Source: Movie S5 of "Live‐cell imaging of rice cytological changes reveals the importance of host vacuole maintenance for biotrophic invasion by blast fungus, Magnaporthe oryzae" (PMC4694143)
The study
The authors use rice and fungal lines carrying fluorescent proteins to follow structures inside living rice cells while the fungus infects them, including the large central vacuole.

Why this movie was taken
It is part of the long-term time-lapse series, made to follow fungus and host together at a single infection site. Sliced inner epidermis of a rice leaf sheath was inoculated with spores of a compatible (virulent) strain. The fungus expresses mCherry in its cytosol (TmC line). The rice expresses GFP fused to a barley sucrose transporter, which labels the vacuolar membrane (vm-GFP line). Three panels: mCherry alone (left, grey), GFP alone (middle, grey), merge (right, mCherry red/pink, GFP green). Each frame is a maximum-intensity projection of confocal sections through the outer half of the epidermal cells. 50 frames, one every 30 min for 24.5 h, starting 16 h after inoculation. Scale bar 20 µm.

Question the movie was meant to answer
Does the vacuolar membrane of rice cells change during infection, and if so, in which cells, when and how, relative to the growth of the fungus?

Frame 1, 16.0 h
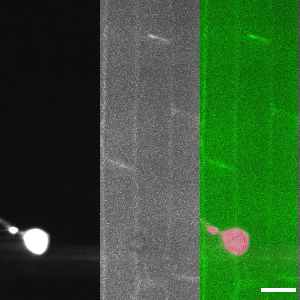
Each rice epidermal cell is mostly one large central vacuole, which holds the cell's turgor, ions and hydrolytic enzymes. Its membrane, the tonoplast, presses the cytoplasm into a thin layer against the wall. The GFP-tagged sucrose transporter reports that membrane, so an intact cell should show it following the cell outline. Here it does, weakly: faint lines run along the side walls of the cell files, and brighter oblique lines mark end walls, probably because the tonoplasts of two abutting cells are seen there edge-on. No cell shows a collapsed or fragmented vacuole, although the dim, noisy signal would hide fine detail.

The fungus is still at the entry stage. Its cytosolic mCherry fills a large rounded body, most likely the appressorium, joined to a smaller body and thin thread that probably belong to the germ tube or spore. In *M. oryzae*, the appressorium uses turgor to drive a narrow peg through the wall, and invasive hyphae then grow inside living cells, wrapped in host membrane. No such hypha is visible yet, though saturation could mask one directly beneath. The appressorium lies over the border between two files, so the first host cell cannot yet be identified. The test is whether hyphae can fill a cell while its vacuole stays whole.

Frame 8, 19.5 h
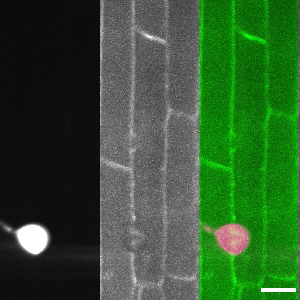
The fungus still shows no hypha inside the rice, but it is probably clearing its spore-side compartment. The small body on the germ-tube side keeps its cytosolic mCherry until 18 h, then dims abruptly and is only a thin trace by 19 h. In *M. oryzae*, the conidium is emptied by autophagy and feeds the appressorium (PMC11808454), which would fit. The appressorium itself does not report the transfer: its outline broadens mainly between 16 and 18 h, before the small body fades, and it then hardly changes although saturation would hide any rise inside it.

That broadening coincides with sharper tonoplasts in all the cell files, including cells far from the fungus, so both are better explained by improving focus than by growth or an infection response. The continuous outlines confirm large, intact vacuoles. A bright strand crosses the middle cell at 17.5 h only, probably a passing transvacuolar strand or fold. Under the appressorium, the border line is broken and mottled, and a patch beside it at 19 h is gone by 19.5 h. This could be local tonoplast or cytoplasmic movement, but shading by the melanized appressorium or signal bleed-through could also contribute.

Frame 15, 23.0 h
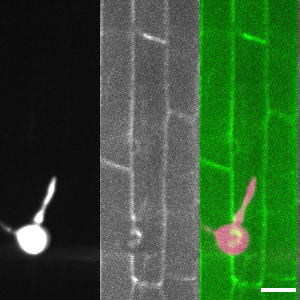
The fungus has entered rice. A hypha emerges from beneath the appressorium by 21.5 h, reaching about 13 µm by 22 h and nearly 30 µm by 23 h. It runs within the outline of the middle-file cell, which is therefore most likely the first host cell; the projection alone cannot prove depth. Its slender form fits the primary invasive hypha, which in *M. oryzae* precedes thicker, bulbous growth (PMC5270211).

That cell's tonoplast still follows the walls, so early invasion apparently does not rupture its vacuole. The hypha probably pushes the tonoplast inward: a faint GFP streak follows its basal 10 µm or so from about 22.5 h. Bleed-through is unlikely there, because a brighter mCherry segment just ahead carries no such streak. In other work, invasive hyphae invaginate the vacuole and keep only a thin layer of host cytoplasm around them (PMC8248803).

Under the appressorium, the patchy GFP persists and becomes a brighter curl on the invaded cell's side, beginning before the hypha shows. Host tonoplast is probably folding around cytoplasm gathered at the entry site, or around fungus hidden there. The appressorium's mCherry is saturated, so a contribution from bleed-through cannot be excluded here.

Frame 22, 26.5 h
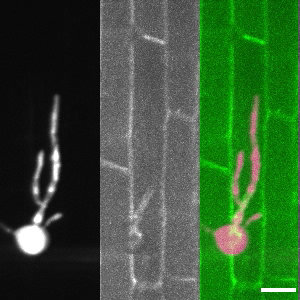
The fungus is now colonizing the first cell, and the host vacuole is apparently reshaping around it. The primary hypha extends by about 47 µm in 3.5 h, slowing slightly as a side branch appears near its base at 24 h. That branch reaches nearly 30 µm, and a second short hypha emerges beside the appressorium from about 25 h. The older part of the primary hypha thickens and develops constrictions, which probably mark septa and early conversion to bulbous growth. All of these hyphae project within the same cell.

Tonoplast GFP follows the basal hypha throughout, but not by steady advance. It is a faint basal streak until 25 h, runs as a thin outline along roughly 34 µm of the hypha at 25.5 h, is back to about 12 µm at 26 h, and forms a clearer 20 µm band at 26.5 h. The vacuole therefore seems to hug the hypha in a shifting fold, although small changes in depth could also bring its membrane in and out of view. Brighter mCherry segments farther along lack GFP, so bleed-through is unlikely. The tip shows no such band; its surrounding tonoplast may simply lie too deep or be too faint. Tonoplast remains continuous along the walls, and neighbouring vacuoles look unchanged.

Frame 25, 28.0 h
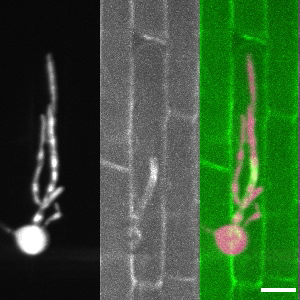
The fungus is filling the first cell by steady tip growth plus branching, and the host vacuole begins to draw away from the cell's far end. The primary hypha advances about 24 µm in 1.5 h, and the side branch about 20 µm. A new basal branch appears by 27.5 h, and the short hypha beside the appressorium forks by 28 h. Older compartments look beaded, probably because of septa or changes in hyphal width.

Tonoplast GFP extends along the primary hypha too, by roughly 17 µm, with its front 50–60 µm behind the tip. Its leading 12–14 µm becomes the brightest part while the basal part is fainter. The vacuole is probably wrapping closely around the maturing hypha, with folded or layered membrane at the front. Reporter missorting to the host membrane around the hypha is an alternative.

Ahead of the tip, a small pocket without the vacuole's diffuse GFP opens in one corner at the end wall by 27 h and enlarges by 28 h, when a faint arc crosses the cell just inside that wall. The tip is still about 9 µm short of it. The vacuole is probably rounding away from the corner, leaving cytoplasm there, before the fungus touches the wall. Along the side walls its outline remains continuous.

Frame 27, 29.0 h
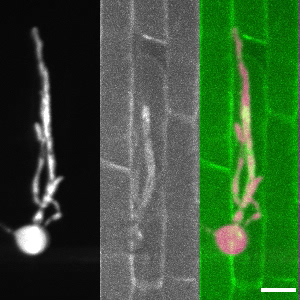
The fungus has probably reached the far end of its first host cell while the vacuole is pulling off that end. The primary tip advances about 8 µm to the end wall by 28.5 h, and by 29 h has gone about 10 µm further, toward the corner, with the distal hypha swung sideways. Contact with the wall could cause this deflection, but the projection cannot show whether the tip has crossed. The side branch puts out a short new fork.

The dim pocket enlarges: at 28.5 h it fills both end-wall corners, with the vacuole's rounded edge between them, and at 29 h it stretches along much of the end wall. In the authors' recording of rice with cytosolic GFP (Movie S3), bright cytoplasm pools at the far end ahead of the hypha in just this way, so the pocket here is probably cytoplasm left by a retreating vacuole. Elsewhere the vacuole's outline remains continuous.

The front of the tonoplast band advances about 30 µm in an hour, against 17 µm in the previous 1.5 h, cutting its distance from the tip to about 45 µm. This fits a vacuole progressively wrapping older hypha, though reporter missorting remains possible. Faint GFP may now also mark the side branch's base.

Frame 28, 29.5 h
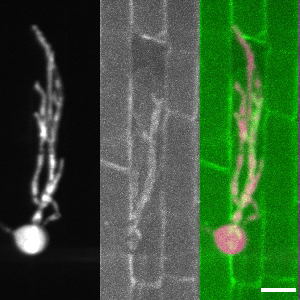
The fungus shifts from advancing at one tip to filling the cell with branches. The primary tip moves only 1–2 µm, as expected if the end wall stops it; it lies at the corner, and crossing remains unresolved. Meanwhile a basal branch grows about 10 µm. The mid-cell bundle separates into at least three strands with several new tips, the most distant over 20 µm beyond the old side-branch tip. That is too fast for growth alone, so hyphae previously overlapping have probably splayed apart.

The tonoplast band swings with one strand toward the opposite side wall and ends in a fork, while the strand leading to the primary tip lacks it. I therefore may have been wrong to treat the band as trailing that tip; it may coat a separate, overlapping hypha.

The dim pocket now spans the cell's far end for about 20 µm, and side-wall tonoplast there fades. The vacuole has probably retreated locally, leaving cytoplasm around the distal hypha, although a focal shift could contribute. Neighbouring vacuoles remain intact.

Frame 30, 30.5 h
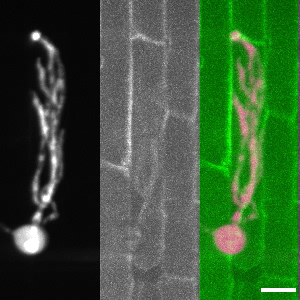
The invaded cell's vacuole is pulling out of shape while the fungus prepares, probably, to leave. At the end-wall corner, the primary hypha's tip stops advancing, draws back about 3 µm and swells into a bright ball about 6 µm wide. In other *M. oryzae* infections, hyphae swell like this before squeezing through a wall as a narrow peg (PMC11808454), but no fungus appears beyond it here. Behind it, branches keep filling the cell, and one basal branch gains about 15 µm.

The tonoplast band curves toward the opposite side wall by 30 h, apparently following different hyphae, then mostly disappears, leaving thin basal strands. That makes a fixed membrane coat or missorted reporter less likely than shifting vacuolar folds. At 30 h the vacuole ends in a dome well short of the far end. By 30.5 h that pocket is filled with diffuse GFP, and a new dim pocket separates a rounded, lobed edge from the near end wall by about 8 µm. The vacuole is shrinking, subdividing or beginning to break; this marker cannot say which.

Tonoplast GFP along one side wall roughly doubles between 30 and 30.5 h, for just the length of the adjoining side cell and ending in a small fold at that cell's end wall. It therefore probably belongs to that neighbour, which seems to respond to its dying or crowded neighbour before any hypha is seen in it. Other neighbours look intact.

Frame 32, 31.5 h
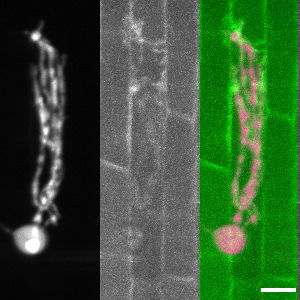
The first cell's vacuole probably gives way just as the fungus starts to cross into fresh cells. By 31 h the rounded edge at the near end is gone, the basal strands give way to diffuse mottling, and no continuous vacuole outline can be traced inside the cell; rupture between 30.5 and 31 h is the likeliest reading, though a membrane marker cannot prove it. By 31.5 h, GFP clumps lie on both side walls about 28 µm behind the end wall, where the neighbours' tonoplasts may contribute.

From the swollen tip at the corner, a thin hypha pokes past the end wall by 31 h and projects about 6 µm beyond the swelling by 31.5 h, when a fainter spur points into the side neighbour. In other infections the vacuole ruptured and the cell died 1.3–2.5 h before hyphae spread (PMC8248803). Here the two fall within about one frame, so their order is unresolved.

The next cell's tonoplast responds almost at once. GFP flares beside the new tip at 31 h, then spreads as a mottled cluster into both cells at the corner, probably as their vacuoles fold around entering hyphae and gathered cytoplasm. The side neighbour's tonoplast stays bright along the shared wall. More distant vacuoles stay intact.

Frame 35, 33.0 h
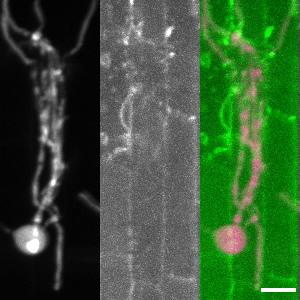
The fungus breaks out of the first cell at several points, and some entered neighbours lose an orderly vacuole quickly. From the swollen tip, one hypha gains roughly 15–20 µm in the side neighbour by 32 h; a second crosses that wall by 32.5 h, as another enters the opposite neighbour. The hypha into the end-to-end neighbour lengthens mainly after 32.5 h. Another runs about 40 µm to the near end wall, slowing there and reaching it by 33 h. A separate hypha entering from outside the field probably belongs to another colony.

The first-entered side neighbour still has a smooth outline at 32 h. By 32.5 h its diffuse GFP has fallen, rings several micrometres wide appear and its end-wall line is ragged, so its vacuole has probably fragmented within about an hour of the first spur. A lens-shaped compartment, about 26 µm long at 33 h and brighter inside than the cleared cell around it, bulges off the shared wall; with no mCherry in it, it is probably a vacuole remnant. The clump first seen on this wall forms its end, so that clump is at least partly this neighbour's tonoplast.

The opposite neighbour's tonoplast gathers into bright clumps at its wall and end-wall corner by 32.5 h, and its side-wall line is patchy by 33 h. The first cell shows little orderly tonoplast, consistent with vacuole loss.

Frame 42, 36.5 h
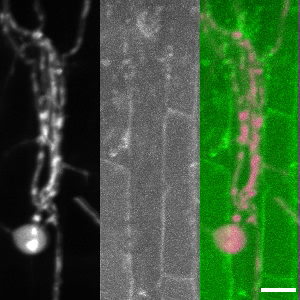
The next rice cells are losing their vacuoles as the first one did, at different speeds. In the end-to-end neighbour, the tonoplast pulls off the shared end wall by 33.5 h as a cup spanning the cell. It contracts until, by 36.5 h, it closes into a fuzzy rounded body about 14 µm wide, so this vacuole is probably shrinking rather than simply folding around hyphae. In the first-entered side neighbour, the lens-shaped remnant shortens from about 20 µm at 33.5 h to 11 µm at 34.5 h and leaves only haze by 36 h, while rings fade to clumps near the end wall. The opposite neighbour's clumps break into small rings and spots, and no continuous side-wall tonoplast remains there by 36.5 h.

The near-end hypha crosses that end wall and leaves the field by 33.5 h. The tonoplast of the cell beyond bows off the wall at 33.5 h and is replaced at 34 h by a bright clump about 6 µm wide, probably collapsed membrane; most of that cell lies outside the field.

A slender hypha reaches about 13 µm into another side cell by 33.5 h, adds about 3 µm and a faint short spur, then stalls. That cell keeps a continuous tonoplast and forms transient strands or folds, as a living vacuole would. The uninvaded cell beyond the damaged side neighbour's end wall keeps a clean outline, so damage remains confined cell by cell.

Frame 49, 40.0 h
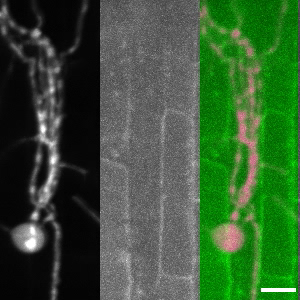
The invaded rice cells are probably finishing vacuole collapse. In the end-to-end neighbour, the rounded tonoplast body is gone by 37 h, within one 30-min step, leaving only a faint ring about 5 µm wide until about 38 h. The shrunken vacuole most likely ruptured, although drift out of the imaged depth is possible. In the first-entered side neighbour, the clump near the end wall thins from 37 h and leaves a faint spot by 39–40 h. The clump in the near-end neighbour fades similarly, and the opposite neighbour keeps only faint spots, probably as leftover membrane breaks down and GFP is lost. Bleaching is an unlikely main cause, because adjoining cells keep clear outlines.

The side cell holding the stalled hypha still has a continuous, round-cornered tonoplast about 6.5 h after entry, with brief folds beneath the hypha. An uninvaded side cell bordering the damaged tissue has the same rounded corner, so this shape is not a sign of withdrawal. Penetration alone does not set the time of collapse: other neighbours lost order within about an hour. More extensive fungal growth may be needed.

The fungus extends little here, and the stalled hypha's short spur does not lengthen. Hyphae look thicker in the side neighbour, and basal hyphae keep continuous mCherry, so the fungus outlasts these vacuoles with its cytosol retained.

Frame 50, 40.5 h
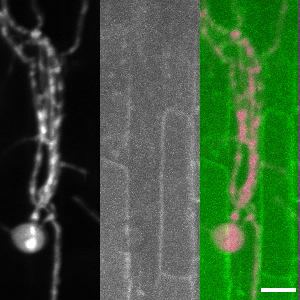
The infected tissue has changed little in this last half hour, and the contrast between cells holds. In the first cell, the end-to-end neighbour, the first-entered side neighbour and the opposite neighbour, no organised tonoplast returns, so their vacuole loss looks lasting, at least in the imaged half of each cell. The visible corner of the near-end neighbour also lacks one. The fungus running through them keeps its cytosolic mCherry and its layout, so these hyphae have not leaked their contents.

The side cell with the stalled hypha still has a continuous tonoplast about 7 h after entry, and that hypha does not lengthen. Its corners are rounded, but no more clearly than that of the uninvaded side cell, so withdrawal is not indicated; rounding is probably how an intact vacuole looks once the adjoining cell no longer contributes membrane. The other colony's hypha also projects over this cell and dims without advancing; it may lie outside the cell.

Overall, the tonoplast first remodels around growing hyphae, then shrinks and disappears cell by cell. Whether fungal effectors, host cell death or both cause this cannot be told from these markers.

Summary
Each rice epidermal cell is kept turgid by a large central vacuole bounded by the tonoplast. *M. oryzae* enters from the appressorium, grows inside the cell and then spreads to neighbours. No hypha shows until 21.5 h, and the tonoplasts follow the cell outlines. The fungus then elongates and branches through one cell, whose tonoplast stays mostly continuous while apparently folding around some hyphae. From 27–28 h the vacuole draws away from the far end, before the tip reaches that wall; by 29.5–30 h the gap is about 20 µm. The tip stops at the wall and swells. By 31 h no vacuole outline remains in this cell, as thin hyphae project past the wall. By 33 h the fungus is in several neighbours. The side and opposite neighbours lose tonoplast order within about an hour; the end-to-end neighbour's vacuole contracts to a 14 µm body at 36.5 h and is gone by 37 h. By 40.5 h heavily invaded cells lack an organised tonoplast, while the fungus keeps its cytosolic mCherry.

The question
The movie answers clearly in which cells and when, but only partly how. Vacuole loss is confined to invaded cells; an uninvaded cell next to them keeps its outline. In the first cell the tonoplast lines the walls for about 6 h after entry, withdraws from 28 h and loses its outline between 30.5 and 31 h, about 9 h after entry and within a frame of exit. Neighbours differ: order is lost within about an hour of entry in the side, opposite and probably near-end cells, in about 6 h in the end-to-end cell, and not in 7 h in a side cell holding a stalled hypha. Shrinkage is visible; rupture is inferred, but in other infections shrinkage and rupture of the vacuole, with cell death, preceded spread (PMC8248803). Projections of the outer half could miss deeper membrane, and one site cannot establish whether vacuole loss causes fungal spread, or the reverse.

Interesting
1. The side cell penetrated by 33.5 h keeps its vacuole for about 7 h and forms transient strands, while its hypha stalls; other neighbours fail within about an hour. Collapse may need sustained fungal growth, or this cell may be resisting. Survival is clear, the cause uncertain, and the hypha's depth needs checking. Test: laser-ablate hyphae soon after crossing and follow the tonoplast.

2. The GFP-dim pocket opens at the end wall by 27–28 h, ahead of the tip. The authors' cytosolic-GFP movie (Movie S3) shows cytoplasm pooling there, then filling the whole cell within one frame. Vacuole retreat may therefore precede rupture by about 3 h. Confidence is moderate, since these are different sites. Test: image tonoplast and cytosol markers together, with full-depth stacks every minute.

3. At 30.5 h the side neighbour's tonoplast brightens along the whole shared wall, about an hour before a hypha is seen in that cell. It may bulge as the first cell loses turgor, respond to damage or effectors, or overlie membrane from the first cell. Timing is fairly certain, cause unknown. Test: add plasma-membrane and actin markers, and compare mechanical wounding of one cell.

